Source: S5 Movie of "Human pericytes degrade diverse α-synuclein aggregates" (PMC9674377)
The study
The authors expose cultured primary human brain pericytes (vascular mural cells) to five forms of aggregated α-synuclein, the protein that accumulates in Parkinson's disease, and follow the cells and the aggregates over time.

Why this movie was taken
It is one of a set of live recordings, one per aggregate type. Here pericytes were treated for 4 h with 100 nM fibrils110, assembled from human α-synuclein lacking its last 30 amino acids and tagged with the dye ATTO-647, then washed and filmed in an incubator microscope (20x objective, 37°C, 5% CO2). Left: red fluorescence alone, the tagged α-synuclein. Right: the same field with red overlaid on a grey transmitted-light image of the cells. The dye alone does not show whether the protein is intact or cut. The printed clock (hours:minutes) runs from 00:00 to 90:20, about 20 min per distinct frame. A scale bar is drawn but its length is not given. The caption does not say whether the donor was a control or a patient.

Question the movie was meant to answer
Where is the tagged α-synuclein relative to the cells over time, and how do the cells behave after treatment?

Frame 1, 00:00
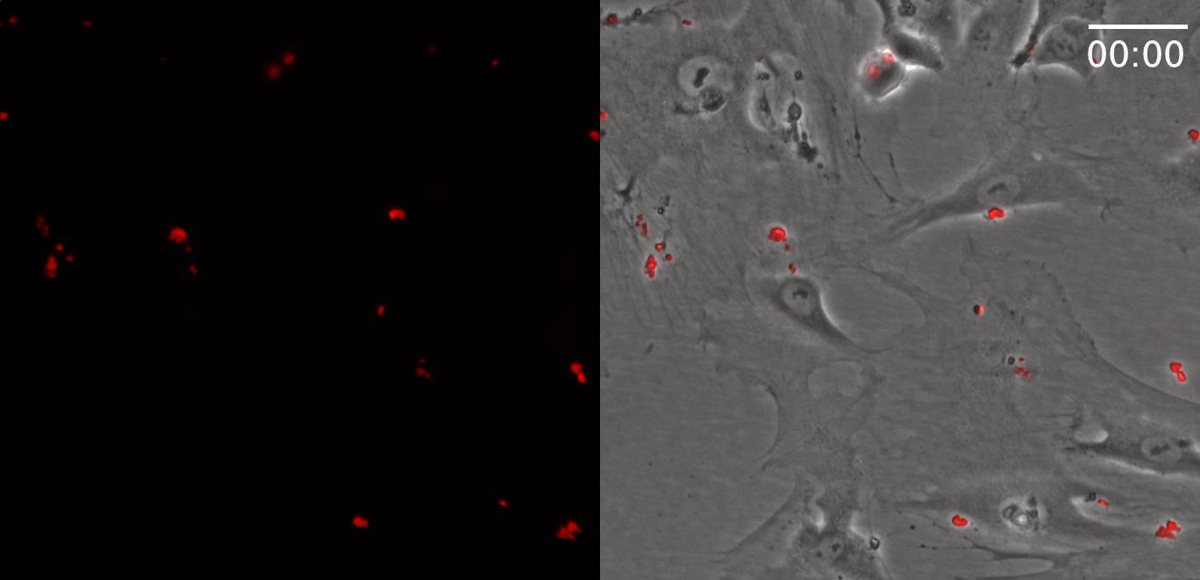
Brain pericytes wrap capillaries, where they help maintain the blood-brain barrier and regulate flow. In earlier work they also took up α-synuclein fibrils and degraded them through lysosomes [PMC9569325], so they could help clear α-synuclein from the tissue around vessels. In culture they lie flat and crawl on actin-rich lamellae. This experiment asks what they do with fibrils of α-synuclein lacking its acidic C-terminal tail. Losing that negative charge lets fibrils associate sideways and clump [PMC8657883], which may help explain the coarse clumps here.

After four hours of exposure and a wash, the tagged α-synuclein is confined to a few compact clumps and smaller puncta, with no obvious diffuse signal in the cells. One clump abuts the nuclear region of a spindle-shaped pericyte, and others lie over thin, spread cytoplasm, where they could be inside vesicles, stuck to the membrane or on the substrate beside a cell; a single projected view cannot separate these. Most pericytes look attached and spread, with clear nuclei and nucleoli. One large, flat pericyte has a dark, granular, untagged body pressed against its nucleus, perhaps a phagosome or residual body formed earlier. Another cell is rounded and bright-edged, carrying blurred tagged spots that probably sit higher, above the focal plane. Rounding could mean division, weak attachment or stress. Clumps that travel with a cell or gather near its nucleus would support uptake.

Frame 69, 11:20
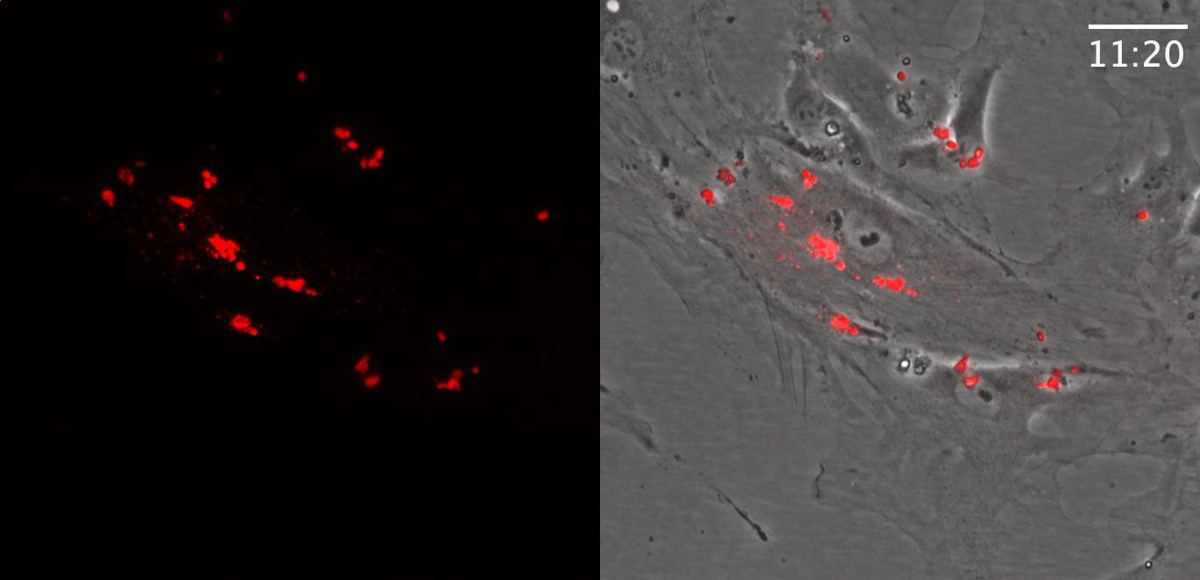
The large pericyte gathers scattered α-synuclein into clumps, brings them beside its nucleus and begins to spread the load through its cytoplasm. Three separate spots over its flat body close into one clump between 01:30 and 03:00. A second group lies in a narrow slit between cytoplasmic edges. The slit closes between 04:30 and 05:10, and the group then compacts and doubles in signal by 06:00. Engulfment is likely, followed by dye dequenching or a change of depth; the first clump does not double, so a focus shift of the whole field cannot explain it. Both clumps lie close to the nucleus by 07:30. The field itself drifts in these hours, but clumps and nucleus also change position relative to each other. Uptake into endosomes and lysosomes is probable, although firm surface attachment is not excluded.

Faint tagged puncta appear near the nucleus from about 05:00 and become numerous by 11:20. Material is probably leaving the large compartments in small vesicles, perhaps after partial digestion, and the dye may mark fragments. The dark, granular body circles the nucleus but stays untagged. Neighbouring cells show mostly compact clumps, so cells seem to differ in handling.

The cell that was rounded at 00:00 respreads by 00:30, and its two tagged spots come into focus and travel beside a nucleus. Its rounding was therefore reversible, perhaps the end of a division.

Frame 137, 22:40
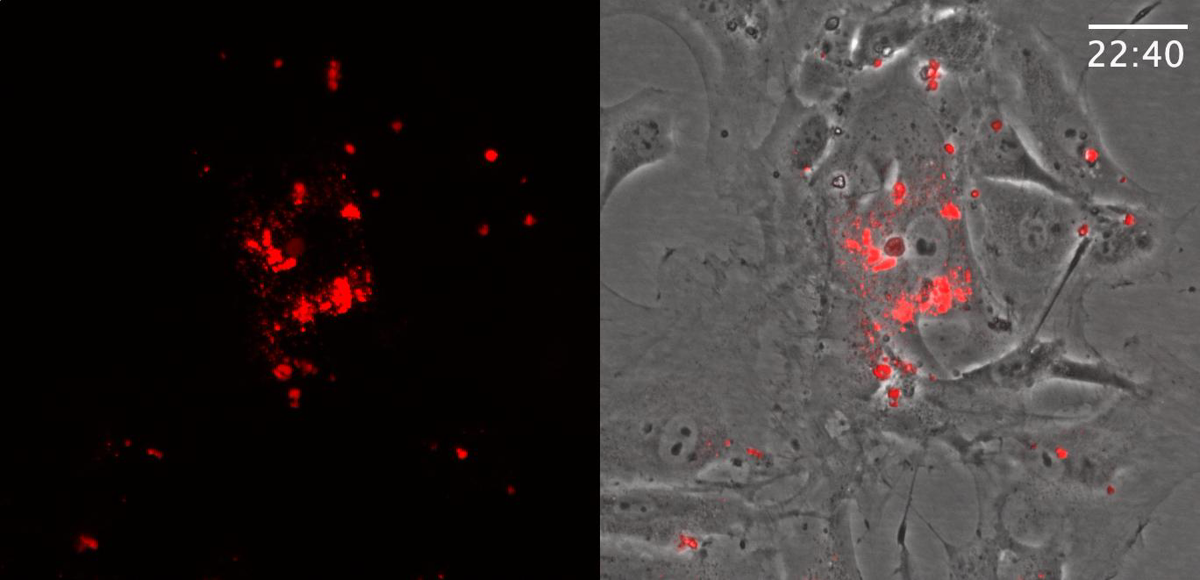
The large pericyte sorts its α-synuclein load into a perinuclear store while more of it reaches small compartments. Its clumps, strung along one side of the nucleus at 11:20, break into granular groups that border the nucleus on several sides by 18:50–20:50, and the surrounding puncta become brighter and denser. The signal over the cell rises at least 2.5-fold by 22:40, while two isolated spots brighten by less than a quarter. Clumps joining from the cell's margin supply part of this; dequenching as packed fibrils loosen or are digested could supply the rest. The nucleus stays dark. The pattern persists while the cell shortens from a long spindle into a compact shape, strengthening the case for uptake into endosomes and lysosomes, with vesicles probably budding off by fission. Degradation is not shown.

The dark body that has accompanied the nucleus since the start moves away from it among the incoming clumps at 12:00–12:50. It becomes round and compact by 13:10 and carries weak, even tagged signal from about 15:10. This suggests an older phagosome or residual body that has now fused with α-synuclein-laden compartments, though overlapping out-of-focus signal is possible.

By 22:40 a pericyte below also shows fine puncta beside its nucleus, so dispersal is not unique to one cell, but other neighbours still hold compact clumps. Most cells remain spread and motile.

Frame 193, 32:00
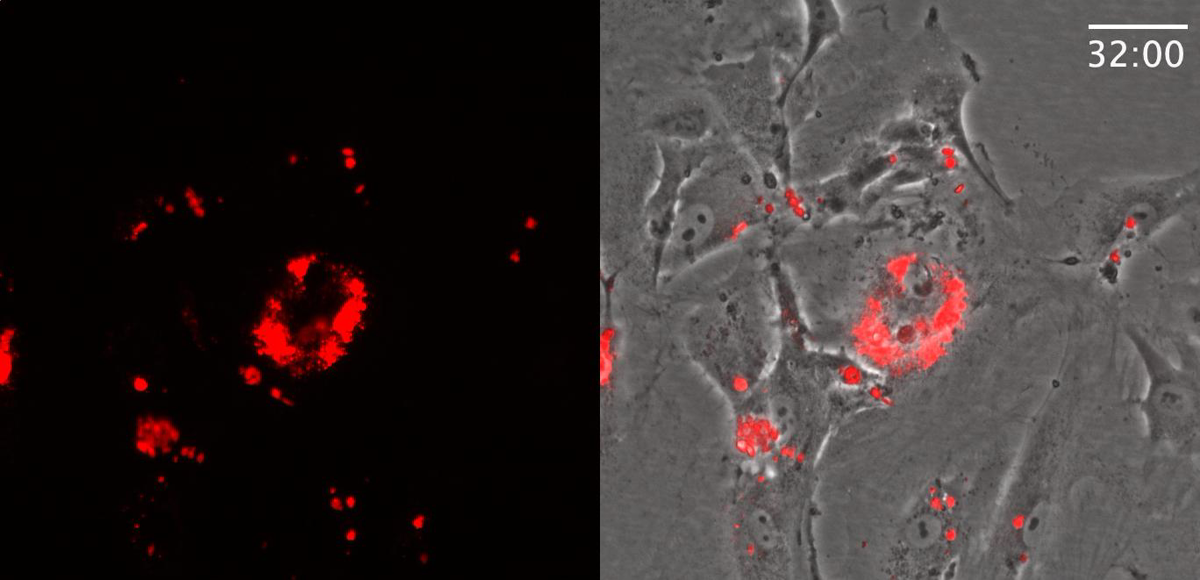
The large pericyte now draws its α-synuclein inward, so the earlier dispersal gives way to perinuclear concentration. Puncta that trailed from the cell at 22:40–24:10 are mostly gone by 27:50. Granules and clumps form an open ring around the dark nucleus, which is dense and nearly free of outlying puncta by 30:30–32:00. The cytoplasm stays broad and flat meanwhile, so cell shrinkage alone cannot explain it. Dynein-driven transport and fusion of late endosomes and lysosomes are probable. The saturated signal cannot show whether material is being degraded. The round, weakly tagged body keeps its place beside the nucleus.

Pericytes around it divide, including cells carrying α-synuclein. One rounds, blebs and probably cleaves at 24:30–25:10. A loaded cell forms two lobes at 28:00, with one tagged punctum in each, and a faintly tagged neighbour does the same at 28:30. Another rounds at 29:10, splits into two spheres at 29:50 and has flattened by 30:20, both its tagged spots staying toward one sphere. Carrying tagged material therefore does not prevent mitosis, and division can share cargo evenly or unevenly.

A ring-shaped clump and its small companions separate from the large cell's trailing puncta by 25:50 and stay over a thin neighbour, so they probably belong to that cell. Other loaded pericytes crawl into view; the added signal there is not evidence of new uptake.

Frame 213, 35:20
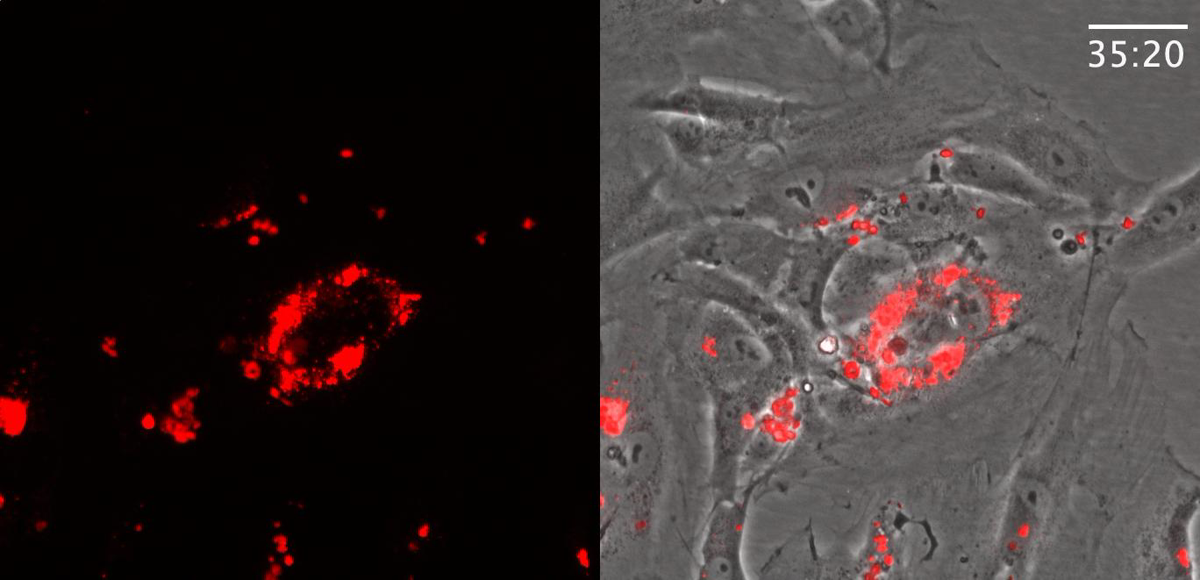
The large pericyte partly reopens its compact α-synuclein store, so perinuclear gathering looks like a shifting balance of transport rather than one-way packing. The nearly round ring at 32:00 stretches into an oval by 34:10, and its granules separate into a long arc on one side of the nucleus and discrete clumps elsewhere, with fine puncta between them. The cell is probably elongating, with kinesin and dynein redistributing lysosomes around its nucleus. Signal persists in dense compartments, so there is no sign of wholesale clearance.

The round, weakly tagged body stays at one end of the ring. In the loaded neighbour below, the clump loosens into distinct rounded compartments by 34:10–35:20, so reorganisation is not confined to one cell.

Next to the large cell, where a thin process lay at 32:00, a bright-edged body appears by 32:30 and becomes strongly refractile by 34:10, with faint tagged signal beside it. It may be a shed or dying cell fragment; most pericytes stay spread and motile.

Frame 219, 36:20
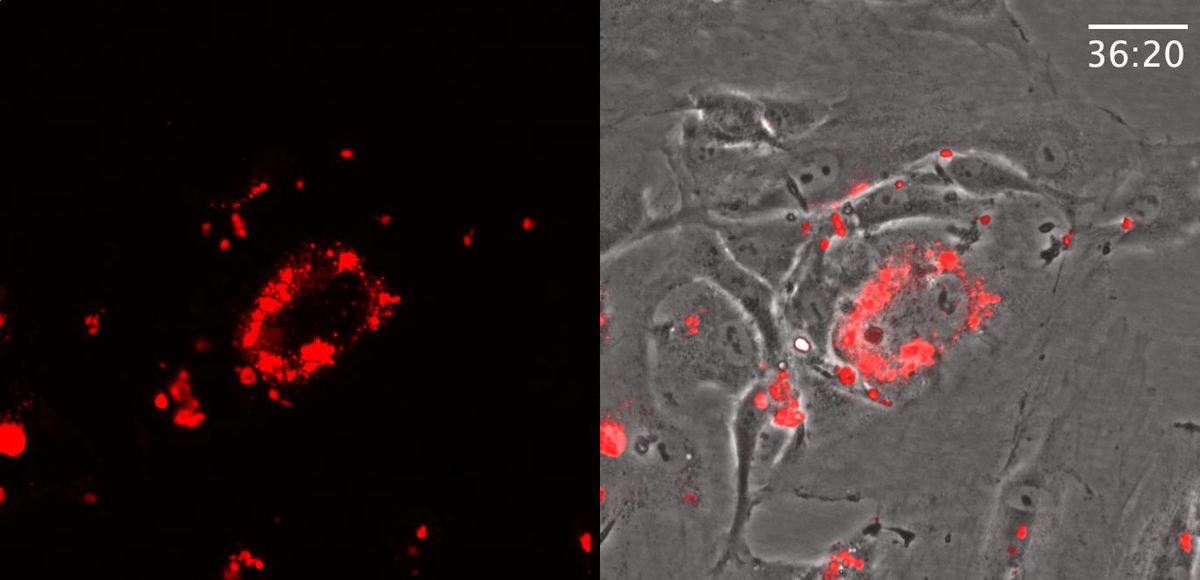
The large pericyte holds its α-synuclein store around the nucleus while rearranging it locally, which fits a settled lysosomal population that still exchanges position and perhaps content. The dense arc on one side of the nucleus resolves into a chain of separate granules by 36:10–36:20, and the largest clump opposite becomes more irregular. The ring shifts with the nucleus and the round, weakly tagged body, as expected of internal cargo. Fine puncta within the ring's dark centre probably lie above or below the nucleus, and give no evidence of nuclear entry.

The loaded neighbour below draws into a thin spindle, and its clump separates into two groups of compartments by 36:00. Above, a row of rounded compartments swings and lines up as thin pericyte processes narrow around it, so cell shape probably steers cargo here.

The refractile body becomes smaller and oval without respreading, supporting a shed or dying fragment rather than a dividing cell. Surrounding pericytes remain attached and motile.

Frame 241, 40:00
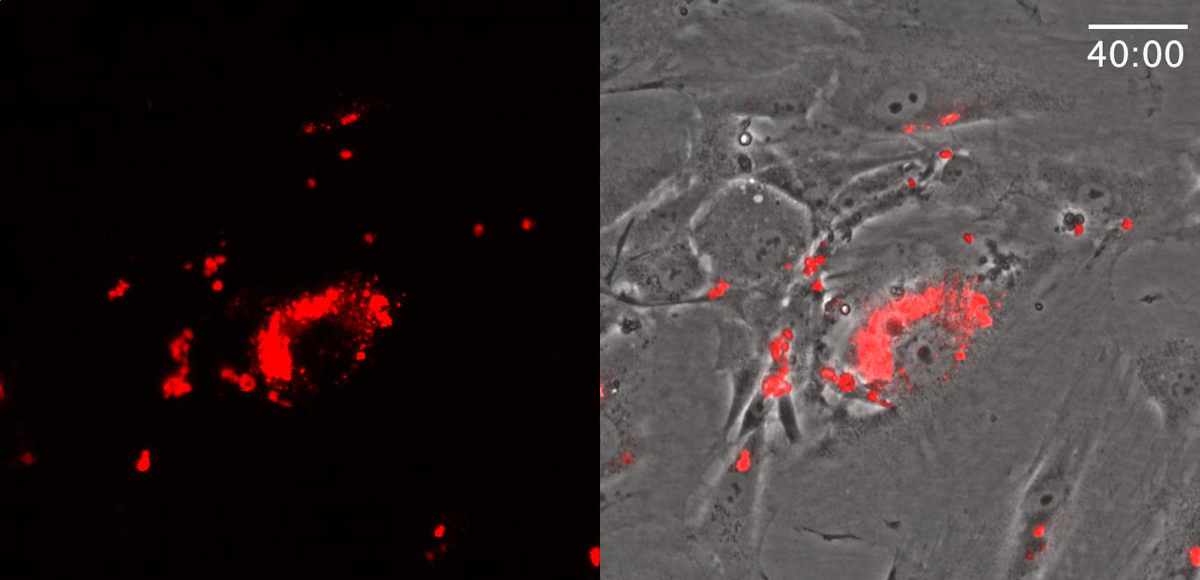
The large pericyte converts its ring of α-synuclein into a one-sided crescent, probably because its nucleus shifts relative to a lysosomal store held near the microtubule-organising centre. By 38:20 the big clump on one flank joins the dense arc across the nucleus, leaving few granules behind. By 40:00 the nucleolus and the round, weakly tagged body have changed relative position, and that body sits within the crescent. Hollow and small compartments by the cell edge barely move, so they may be tethered or belong to another cell.

In the loaded neighbour's cluster, one rounded compartment parts from the row between 38:20 and 38:40 and settles against the nucleus of a pericyte already lying just below. It keeps that place to 40:00, with a few fine puncta around the same nucleus. It was therefore probably this second cell's own cargo, stacked over the neighbour's. Above, a string of puncta travels with a migrating cell's nucleus, so this part of the row earlier credited to narrowing processes is more likely that cell's own cargo.

The heavily loaded cells at the margins leave the field, so the lost signal is not clearance. The refractile body breaks into smaller beads, supporting a dying fragment.

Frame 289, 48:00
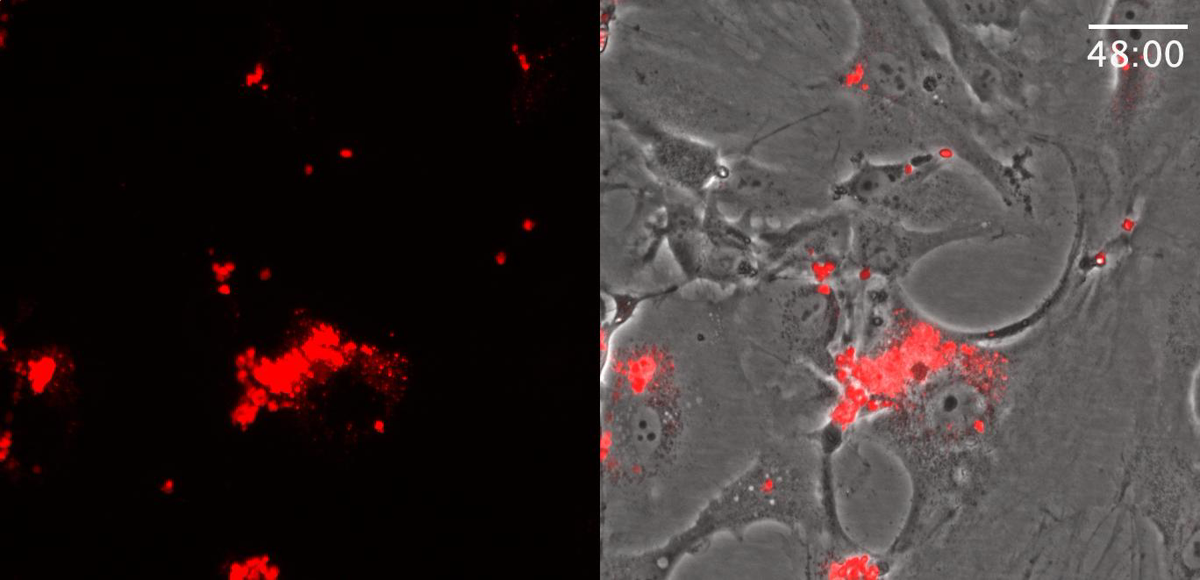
The large pericyte keeps most of its α-synuclein in a compact store while its fine vesicles stay spread out, so concentration and dispersal coexist. Its crescent straightens into a band beside the nucleus by 44:00, then shortens and thickens by 48:00, with the round, weakly tagged body still within it. Fine puncta cross to the band's far end and around the nucleus, most densely at 45:20–46:40. Dynein-driven clustering with continued vesicle exchange is probable; clearance is not evident.

The neighbour's rounded compartments reach the hollow ones by 43:00 and all press against this store by 44:00. Distinct hollow compartments persist at the contact, so apposition is clear but transfer between cells is not. The compartment that had left the row keeps to its nucleus as that pericyte moves to the lower edge by 46:00, supporting internal cargo. A newly arrived pericyte also combines a juxtanuclear clump with surrounding puncta.

Beside two tagged spots that stay fixed as cells pass, a pericyte contracts at 42:00, forms two bodies with a constriction at 42:10 and respreads by 42:40, so division continues here. The spots probably adhere to the substrate. Pericytes also retract into concave-edged processes around smooth, apparently cell-free gaps by 46:00–48:00, probably under contractile tension, while most remain attached.

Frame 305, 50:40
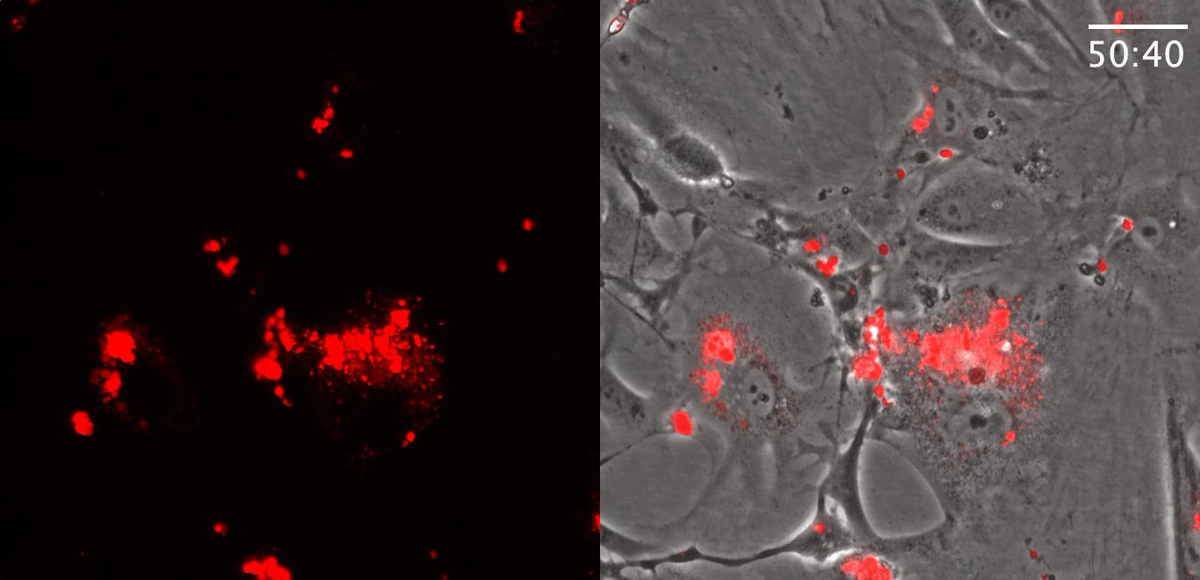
The large pericyte loosens its α-synuclein store again, as its dense band breaks from about 49:20 into separate granules with many fine puncta among and around them by 50:40. Over the same hours the smooth gap beside it closes. A neighbour with its own nucleus spreads in from the far side, so the large cell need not have filled the gap alone; it is probably respreading too, with its lysosomes dispersing along microtubules. The nucleus stays dark, the round, weakly tagged body remains beside it, and signal stays strong, so this is redistribution rather than clearance.

The neighbour's rounded compartments begin to part from the store by 49:50 and keep their discrete form along a narrow process, although some granules still bridge the two at 50:40. The contact therefore looks like apposition of two cells' cargo, with no sign of bulk transfer, though small exchange would be missed.

A second loaded pericyte migrates fully into view, its juxtanuclear clump now in two groups with puncta around them. A tagged drop near its rear sits on a thin strand at 49:50; it may be in a retracting tail or another cell.

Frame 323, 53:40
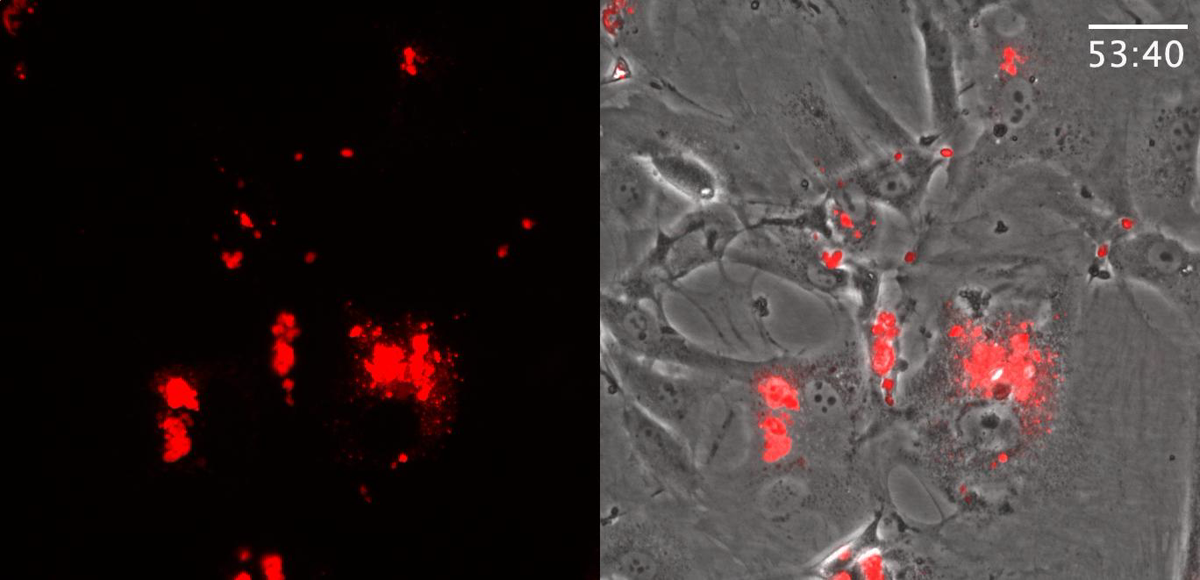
The second loaded pericyte gathers its outlying α-synuclein as it migrates. The drop behind it closes on the lower clump from 51:10 and is no longer separate by 52:10, leaving two lobed stores beside the nucleus. This favours cargo in a retracting tail, carried inward probably by retraction and dynein, although capture from the substrate or another cell remains possible. Clustering is clear; membrane fusion is not.

The large pericyte draws its loose band into a rounder store by 53:40, still fringed by fine puncta, so dispersal reversed again within hours. A clear gap opens between it and the neighbour's compartments by 51:40, and these align as their cell body narrows, with no evident bulk transfer. A small dark fragment with weak tagged signal appears near the large cell's outer cytoplasm on the side away from the store.

At the lower edge, a spindle-shaped pericyte carrying one tagged spot loses its long process and contracts beside a heavily tagged clump, becoming bright-edged by 53:40. Retraction under tension, weakening attachment or early death could explain this.

Higher up, one clump stays put while its companion breaks into puncta that shift with a passing nucleus, so they probably belong to different cells. The lower gaps shrink as pericytes respread, while signal persists.

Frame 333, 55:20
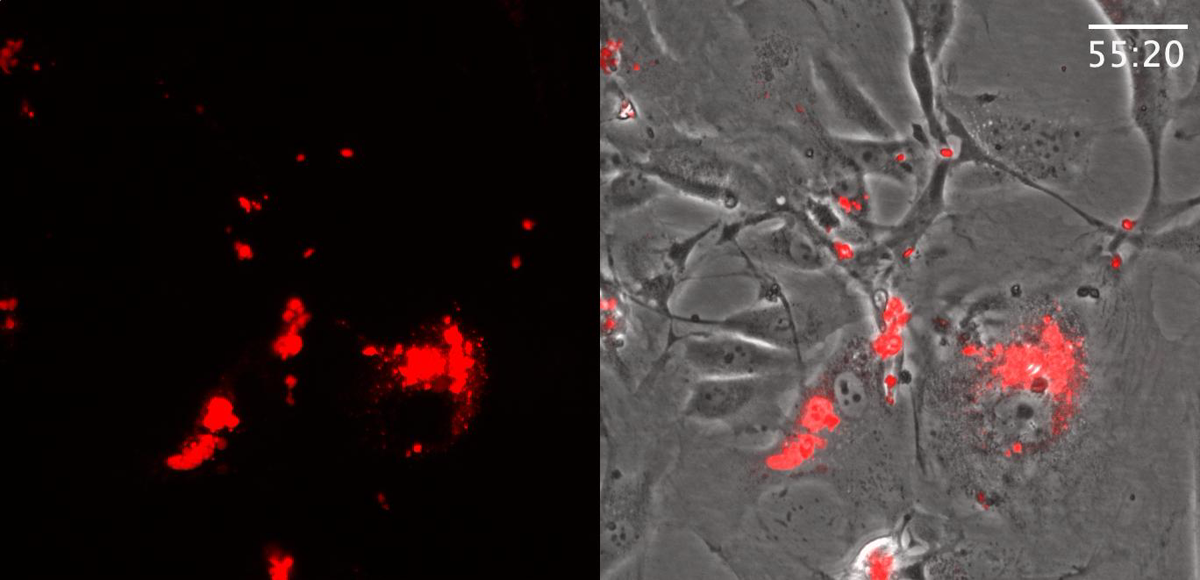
The second loaded pericyte tows its α-synuclein as it crawls, its two stores behaving as linked but separate groups. The upper store keeps close to the nucleus while the lower one lags, so the upright pair tilts into an oblique, stretched tail by 54:50. That suits cargo behind an advancing nucleus.

The large pericyte's nucleus, store and round, weakly tagged body shift together, while fine puncta trail on one side and line the nucleus on the other. In the neighbour, the rounded compartments draw away from smaller ones that stay put on the process, probably tethered.

The upper clump I described as stationary moves after 54:30, so adhesion to the substrate is now unlikely for it. A loaded cell leaves at the top and tagged material enters from the side, so neither change reports clearance or uptake.

Pericytes fill the large oval gap, while another stretches a thin strand between two fixed tagged spots. At the lower edge, a loaded cell becomes more refractile; division, detachment and stress all remain possible.

